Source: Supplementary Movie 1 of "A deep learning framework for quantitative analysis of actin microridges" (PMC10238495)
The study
The authors film the skin of living, anaesthetised zebrafish embryos at about 2 days after fertilisation and use a trained neural network to outline microridges, the actin-rich protrusions on the apical surface of outer epidermal (periderm) cells, so that their shape and dynamics can be measured.

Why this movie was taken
It is a time series of one tracked periderm cell, from the text over the yolk, used as input for flow analysis. The embryo is from the line Tg(actb1:GFP-utrCH), whose GFP marks filamentous actin; no treatment is described. The cell was cut out computationally, so everything outside it is blank. Left: greyscale actin signal (axes in pixels, grey bar 0 to 255; the small scale bar has no stated length). Right: apparently the network-segmented microridges of the same cell, false-coloured by scaled intensity from 0 (blue, also background) to 1 (dark red), axes in µm, about 28 µm across. Confocal, frames about 0.6 min apart; printed clock 0.0 to 23.4 min.

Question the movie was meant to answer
What, if anything, happens to the microridge pattern and its actin intensity on a single cell over time?

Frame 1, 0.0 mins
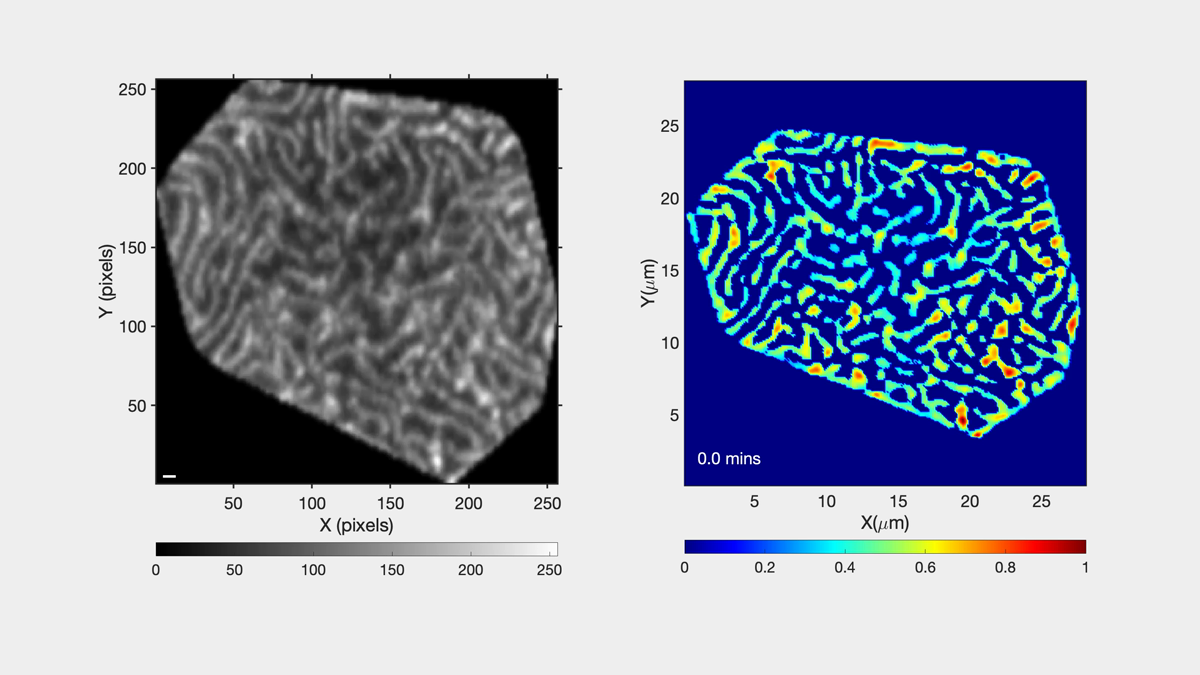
This periderm cell, part of the embryo's outermost skin layer, carries a maze of microridges on its apical surface: long, low folds of membrane filled with a network of F-actin (PMC6704121). The GFP-utrophin probe binds filamentous actin, mainly its more stable pool (PMC4309568), so its signal shows how F-actin is shared among ridges and the cortex beneath. Each image is stretched to its own brightest point, so it cannot show absolute amounts. In other zebrafish work, ridges assemble from finger-like actin pegs that coalesce as myosin II contracts the apical cortex, keratins later stabilise them (PMC7535935), and neighbouring ridges bend, break and merge (PMC4309568). They are thought to help hold mucus on the skin. The movie asks how far this pattern and its actin distribution shift over about 23 minutes in an untreated cell.

In this first frame the cell already has a dense, labyrinth-like pattern, so the initial peg stage is largely past. Order varies across the surface: along one flank the ridges run long, evenly spaced and roughly parallel to one another, whereas the middle holds shorter, irregular and dimmer pieces, some of which may be segmentation breaks where actin is faint. F-actin is richest in patches near the borders and toward the opposite, lower flank, perhaps where ridges meet or cortex is denser. Along the edge, junctional actin probably contributes too. One frame cannot show whether any of these patches are growing or contracting.

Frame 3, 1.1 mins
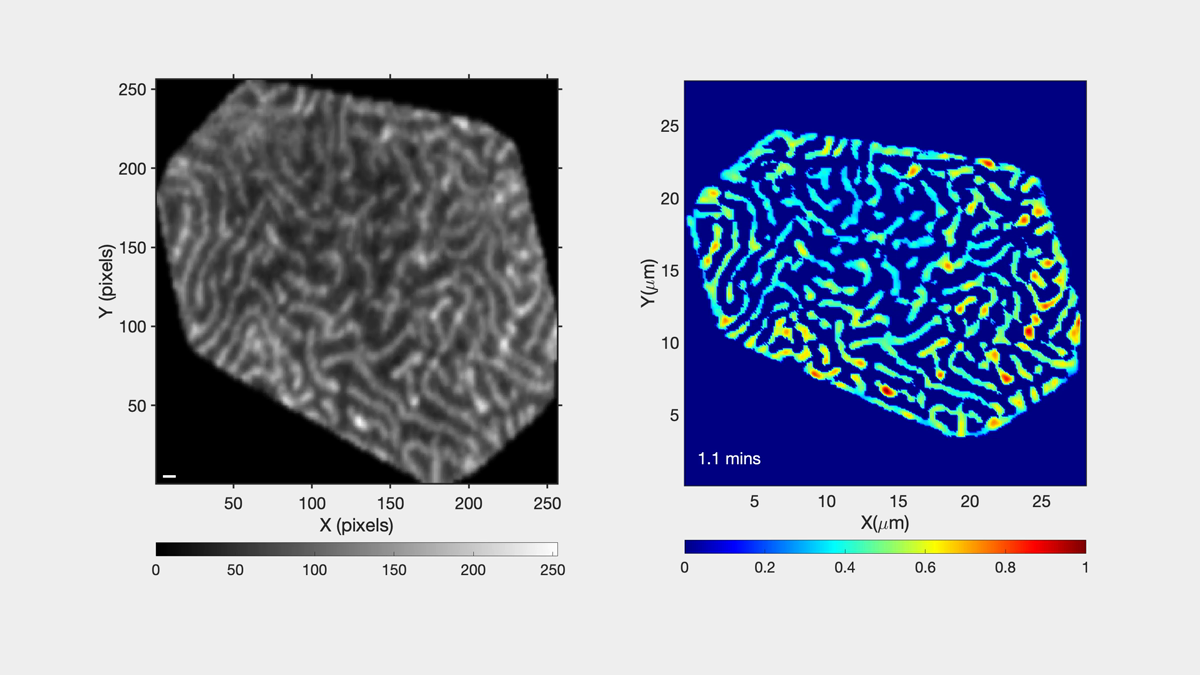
The cell keeps the same overall microridge layout over this first minute: the long, parallel ridges along one flank persist, and the middle remains the dimmer, more irregular region. That persistence fits ridges built from cross-linked actin, which can exchange subunits while the fold holds its place.

Toward the lower flank, F-actin now resolves into longer, continuous ridges where the signal was hazy and broken. Some pieces may have joined, but the whole area sharpened within about a minute, so a small shift in focus on this curved skin is the simpler explanation. The earlier note's actin-rich patches there should therefore not be read as stable features.

The brightest spots have also changed places, and a brief brightening in mid-cell has already faded. Local actin turnover or cortical contraction could do this, but so could focus, so no sustained actin pulse is established yet.

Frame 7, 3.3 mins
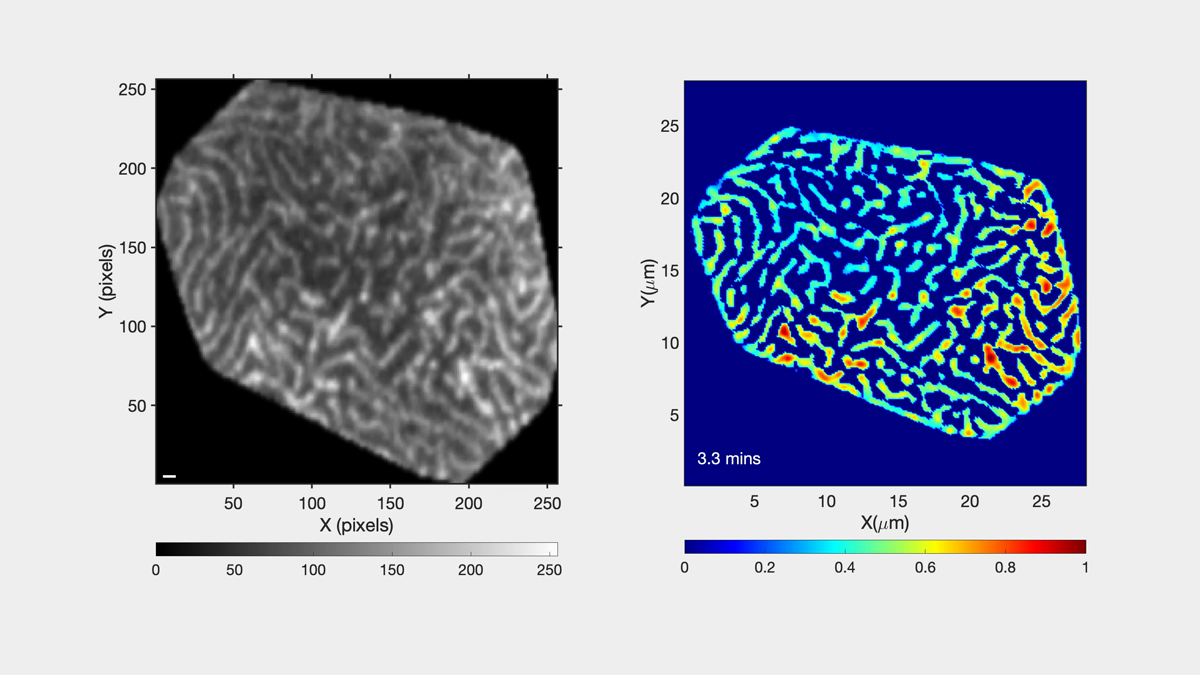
The cell now holds two F-actin-rich patches for longer than the earlier flickers, while its overall ridge layout persists. One lies in the lower half toward the far flank, the other just below the cell's middle. Both are recognisable from about 2.2 to 3.3 min, even as nearby ridges blur and then sharpen again, so focus alone explains them less well. By 3.3 min, ridges crowd and brighten around the far-flank patch. Local cortical contraction could be concentrating actin there. In other zebrafish work, myosin-driven contraction of the cortex helps pegs coalesce into ridges (PMC7535935), although blocking myosin II for an hour left ridge length in older larvae unchanged (PMC4309568). Myosin is not labelled here, and new actin assembly would look similar.

The long parallel ridges along one flank keep their alignment and bend as a set, whereas the short central pieces change direction more from frame to frame. Perhaps the parallel ridges are better braced, but fine detail is altering along the flank too, so it is their common direction that is steady. Individual breaks or fusions remain uncertain, because the upper flank has become hazy and faint ridges there may drop out of the segmentation.

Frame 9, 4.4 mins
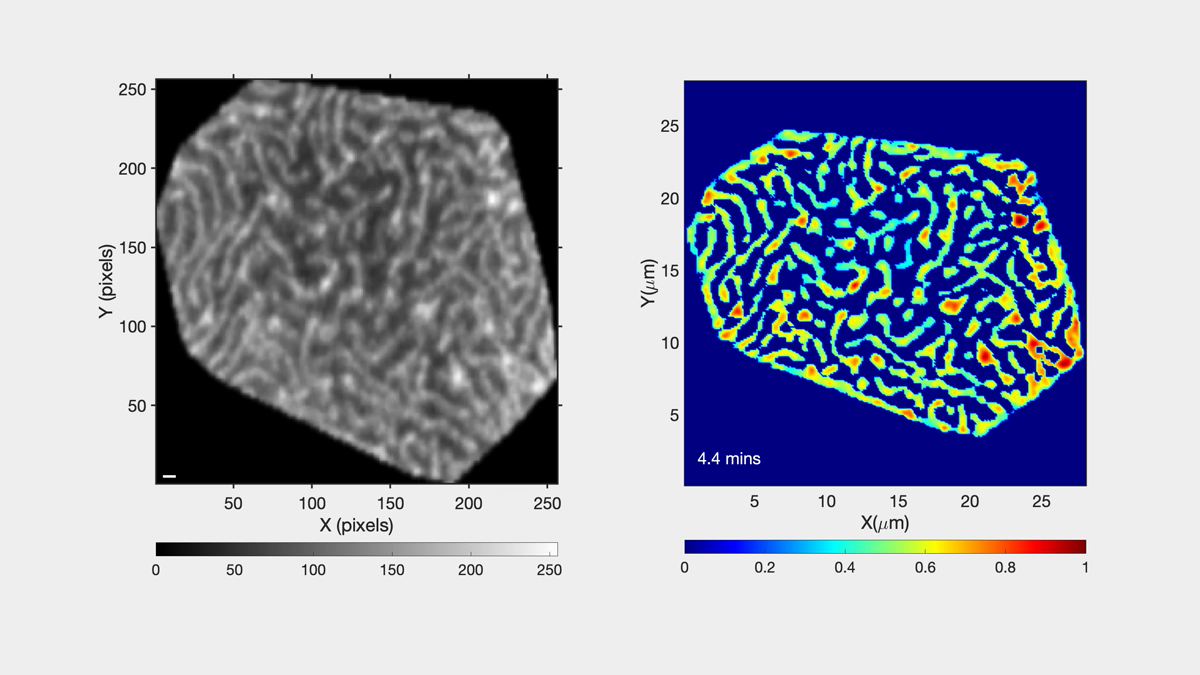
The cell keeps its maze while F-actin persists at a few compact spots. The clearest is a pair beside the right-hand border, already present at 3.3 min and still bright at 4.4 min even as the surrounding ridges dim and recover. They probably mark actin-dense ridge meeting points or local cortical accumulations, though nothing here distinguishes assembly from contraction.

The other two patches hold up less well. The central one lasts to 3.9 min and is no longer distinct at 4.4 min. The lower one fades into haze and then returns as a small spot near the same place, without the bright, crowded ridges around it. This weakens my earlier suggestion of a contraction there, because the whole lower region blurred as the upper one sharpened, as a tilt in focus would produce.

Parallel ridges now stand out along the upper border, so their earlier absence was probably optical. The short central ridges still differ most between frames, with more curved pieces now, perhaps from bending and reconnection. The general brightening may partly reflect focus or scaling, so it is not firm evidence of cell-wide actin gain.

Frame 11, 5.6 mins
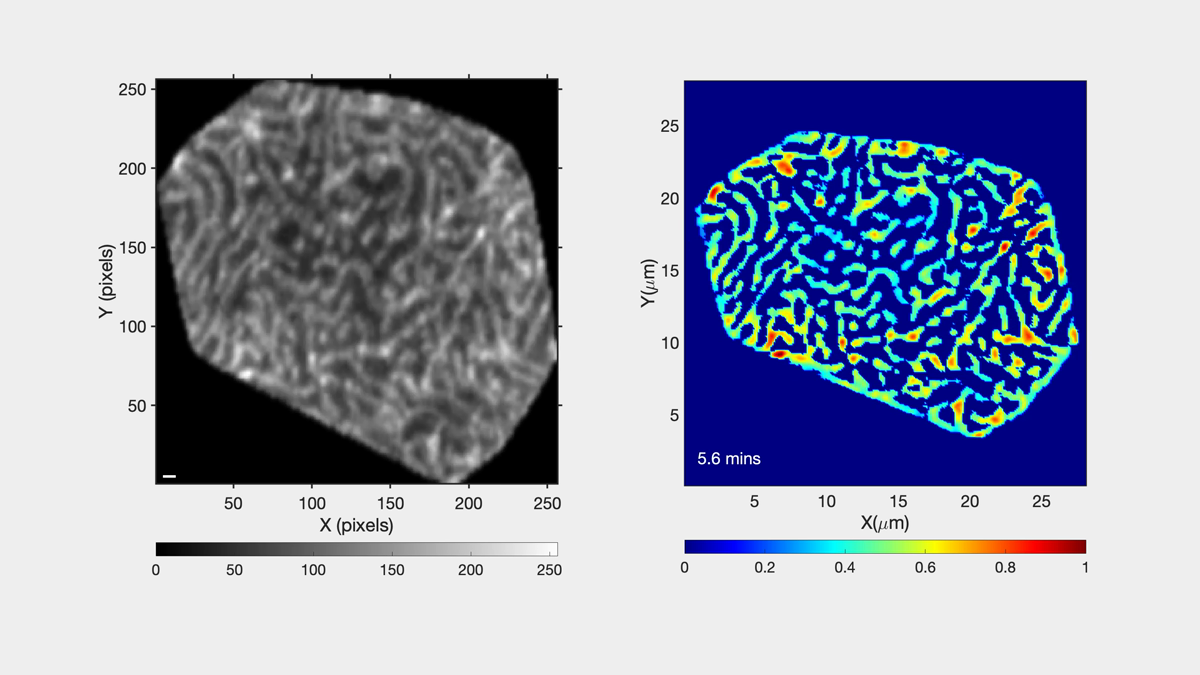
The cell keeps its brightest F-actin foci through 5.0 min, so some accumulations last beyond a minute. The focus beside the right-hand border is still present then, though the ridges around it have become hazy. The lower-right spot stands out strongly, in the same place where it has been recognisable since about 2.2 min. A local site that holds actin for several minutes is more likely than a passing flicker, although assembly and contraction remain indistinguishable.

The image labelled 5.6 min does not look like the next half minute of this cell. Ridges match those at 5.0 min far less well than any earlier pair of successive frames, and the change reaches every part of the surface at once, including dark gaps in the upper middle and loops around a gap at the lower tip. The clipped outline differs too. Remodelling of a whole maze in one interval, with no intermediate, is unlikely; a frame out of sequence is the simpler reading. The apparent loss of both foci, and the bending or parting of ridges at the gaps, should therefore not be read as events. The parallel flank ridges are still ordered, which shows it is the same cell. No cell-wide actin trend can be read.

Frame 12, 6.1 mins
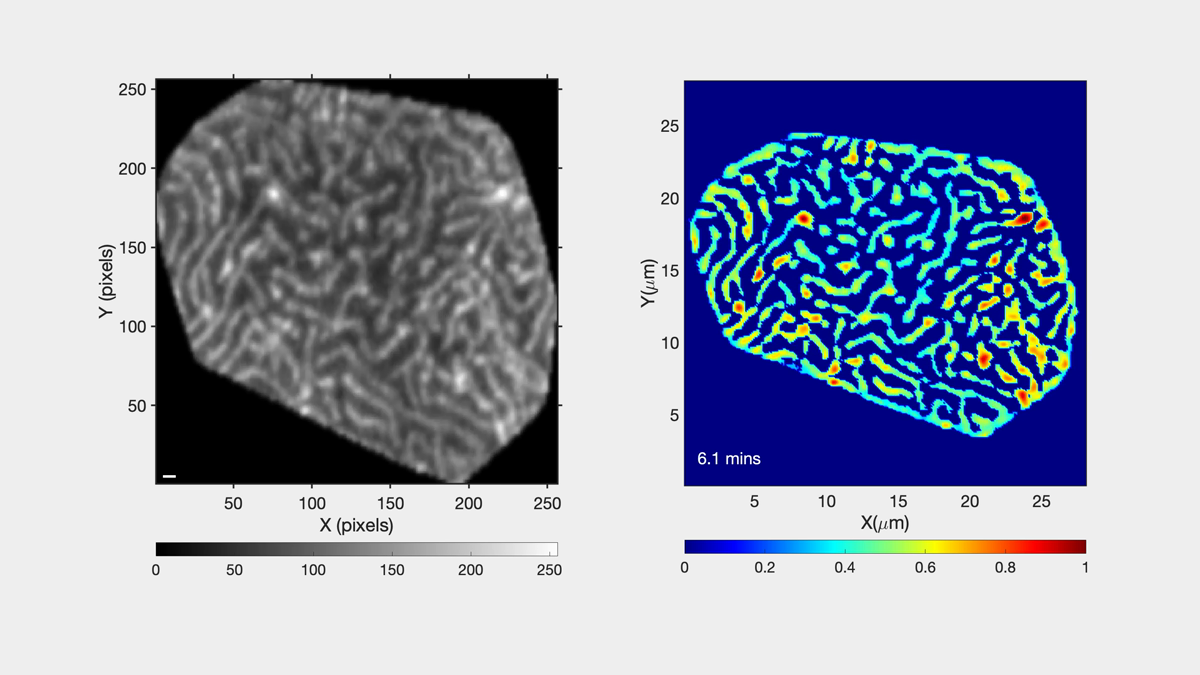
The cell resumes the pattern it had at 5.0 min, which confirms that the 5.6 min image is out of place and that its maze was not rebuilt in between. Several F-actin foci therefore carry over. The spot near the right-hand border sits where one has been present since 3.3 min, and a lower-right spot also remains in its earlier place. These sites have kept their actin for two minutes or more, which suggests locally maintained assembly or contraction rather than a passing flicker.

The compact spot where several ridges converge in the upper left was only weakly present at 4.4 and 5.0 min and is now among the brightest in the cell, so actin has been accumulating at a ridge meeting point or in the cortex beneath it. New assembly and contraction could each do this.

The dark gaps in the upper middle and at the lower tip are absent because they belong to another moment, and they say nothing about ridges parting here. Longer ridges run beside the lower border, as they did at 5.0 min. The central ridges stay short and dim even where sharp, so their irregular order is probably real rather than just blur.

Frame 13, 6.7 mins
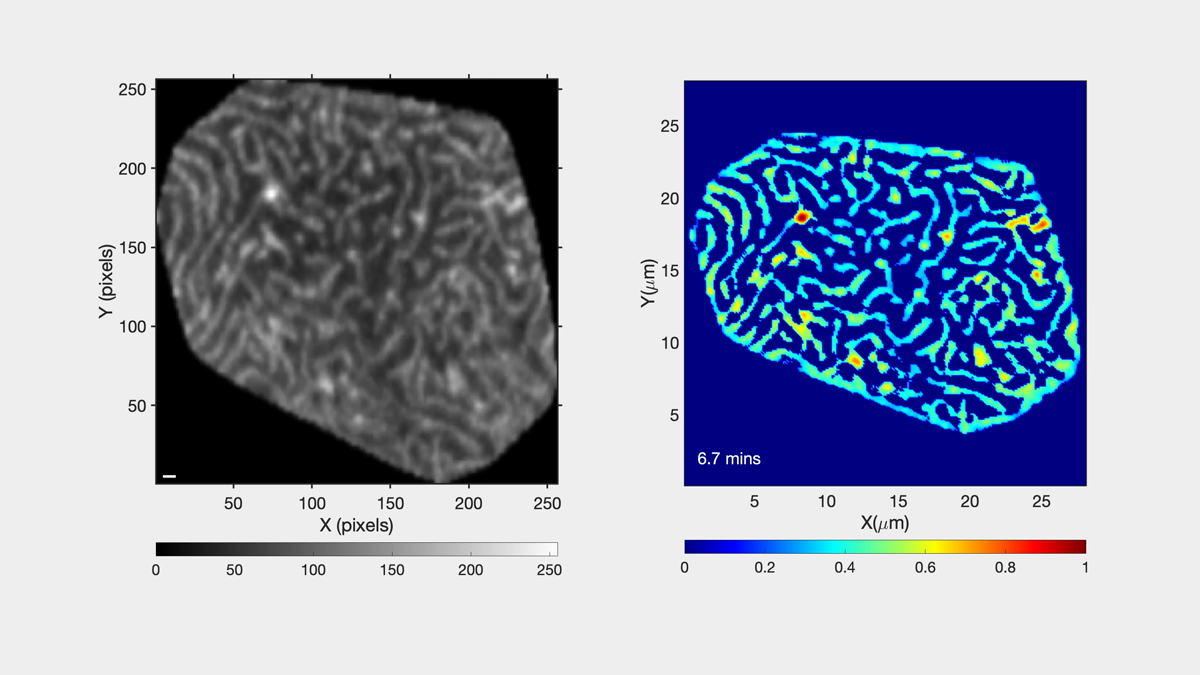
The cell keeps one compact F-actin accumulation while another loosens in shape, so its bright spots do not all behave alike. The upper-left spot stays in place at the end of a long, straight ridge and becomes the dominant focus, with nearby ridges still sharp, which makes it a real local structure. It is probably an actin-dense junction or a cortical focus beneath the ridges. Beside the right-hand border, the compact spot now resolves into short, branching ridge segments. That site remains actin-rich relative to its surroundings, so the actin may have spread along neighbouring ridges rather than been lost.

Just below the upper-left spot, a small branched piece now stands out, perhaps where short ridges have met, though one frame cannot establish fusion. Toward the lower right, ridges appear curled into a whorl, but haze there makes their connections uncertain. The parallel flank ridges hold their order. The lower intensity of most ridges coincides with an unusually strong upper-left focus, and each image is scaled to its brightest point, so it does not establish net actin loss.

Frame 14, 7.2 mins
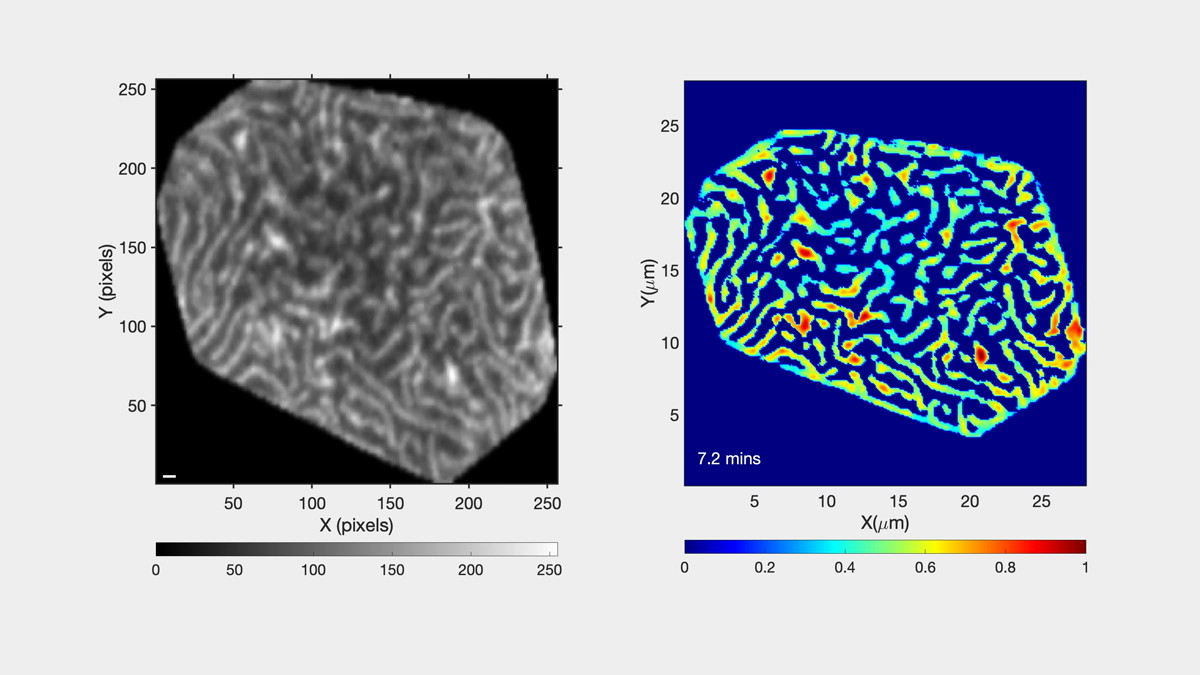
The cell keeps its ridge maze while its actin-rich spots turn over one by one. The compact upper-left spot fades to a modest remnant about a minute after it stood out at 6.1 min, while the branched piece just below it becomes brighter and denser. Because that piece was already present, this looks like two separate foci changing, not one moving. Ridges around the fading spot stay resolved, so its loss is good evidence of real local actin turnover or dispersal. Short-lived assembly or cortical contraction pulling ridges together could underlie both changes. A new spot also appears further toward the upper-left border, where a narrow ridge loop is no longer distinct.

Near the right-hand border, several short ridges now converge on an actin-rich node, at the site that has been enriched since 3.3 min. In the lower right, the diffuse patch is again a compact spot, in the same place where a focus stood from 5.0 to 6.1 min, so this site repeatedly gathers actin. The apparent whorl resolves into a hooked ridge among curving neighbours. Long ridges sharpen along the lower border too, so focus probably explains part of this; the cell-wide brightening follows the fading of one dominant focus and may only be rescaling. The centre stays dim and fragmented.

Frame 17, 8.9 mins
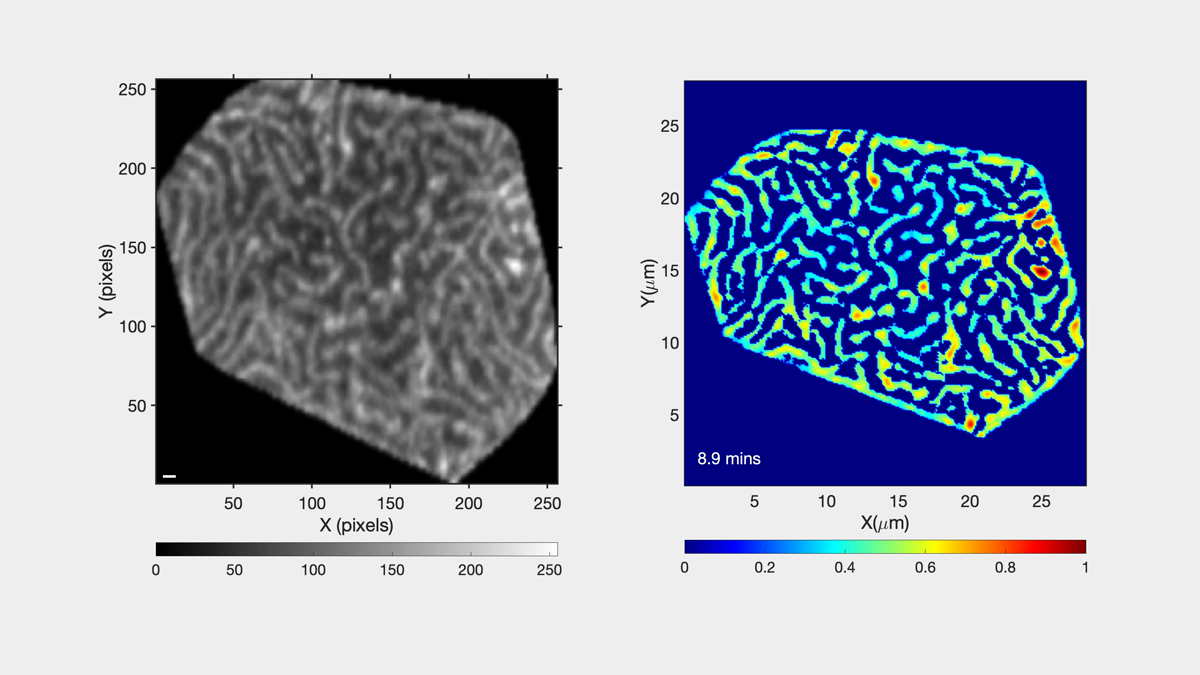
The cell's richest F-actin shifts toward its right-hand border as several accumulations elsewhere dissolve. The lower-left patch is still dense at 7.8 min, breaks into small spots by 8.3 min and is gone by 8.9 min, with ridges resolved in its place, so its actin has probably disassembled or spread back along them. The compact lower-right spot, long a site of enrichment, loosens over the same period, though haze there makes its fate less certain.

Beside the right-hand border, the actin-rich zone lasts throughout, but its individual spots keep changing. This could be a locally active patch of cortex, where repeated assembly or contraction outlasts any one focus.

In the dim centre, two curved pieces that look separate at 8.3 min form one long S-shaped ridge at 8.9 min. This is a good candidate for end-to-end joining, although a faint link may already have existed. The parallel flank ridges persist. Because each image is scaled to its own brightest point, the rise and fall in displayed signal does not report cell-wide actin.

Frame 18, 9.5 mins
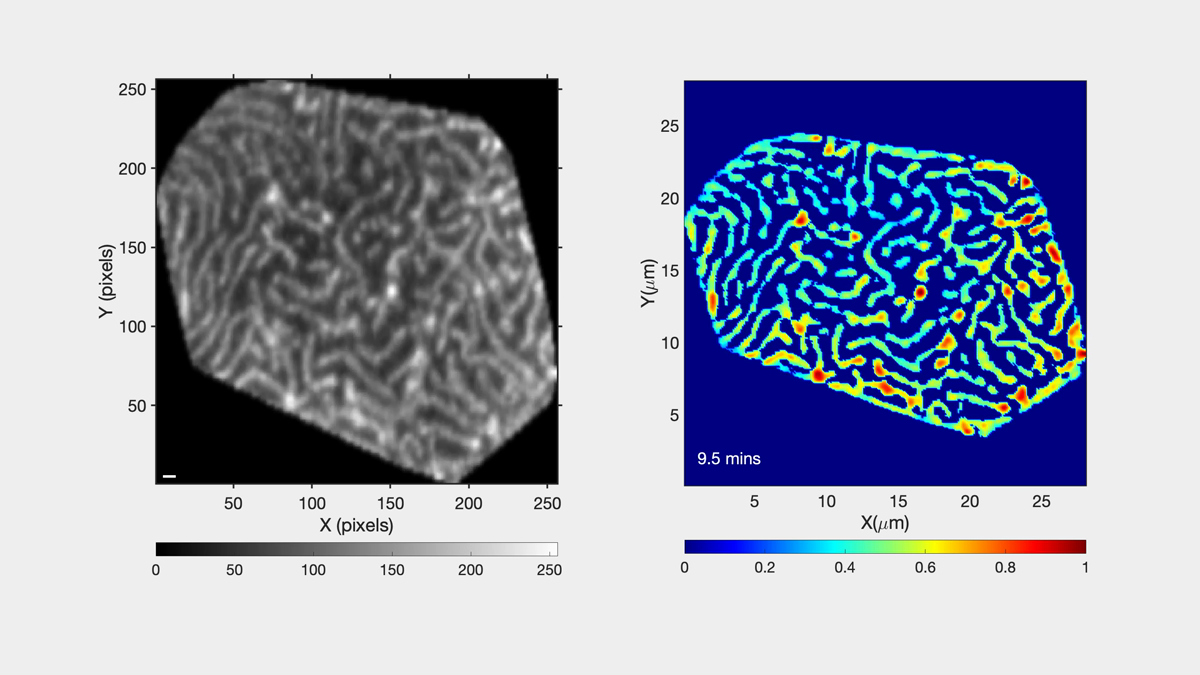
The cell breaks up its richest F-actin patch and builds up smaller foci elsewhere, while the maze stays put. Beside the right-hand border, the brightest spot is gone and only smaller accumulations remain along the edge. Neighbouring ridges are sharper than before, so blur cannot easily explain the loss; the actin has probably disassembled or spread into them. The border zone stays active, but less intensely than before.

In the centre, a modest spot at the end of a hooked ridge brightens without moving, consistent with local assembly or compaction by contraction. Another focus appears in the upper left, where two ridges meet at a peak. It lies at the same place as the focus that was bright at 6.1 to 6.7 min and had vanished by 8.9 min, so a ridge meeting point may gather actin more than once. Others form near the lower border. Sharper focus may exaggerate these gains, as well as the longer, bent ridges now resolved in the lower half.

The central S-shaped ridge remains continuous, which supports a real connection there, though not proof that it had just fused. The parallel flank ridges keep their order.

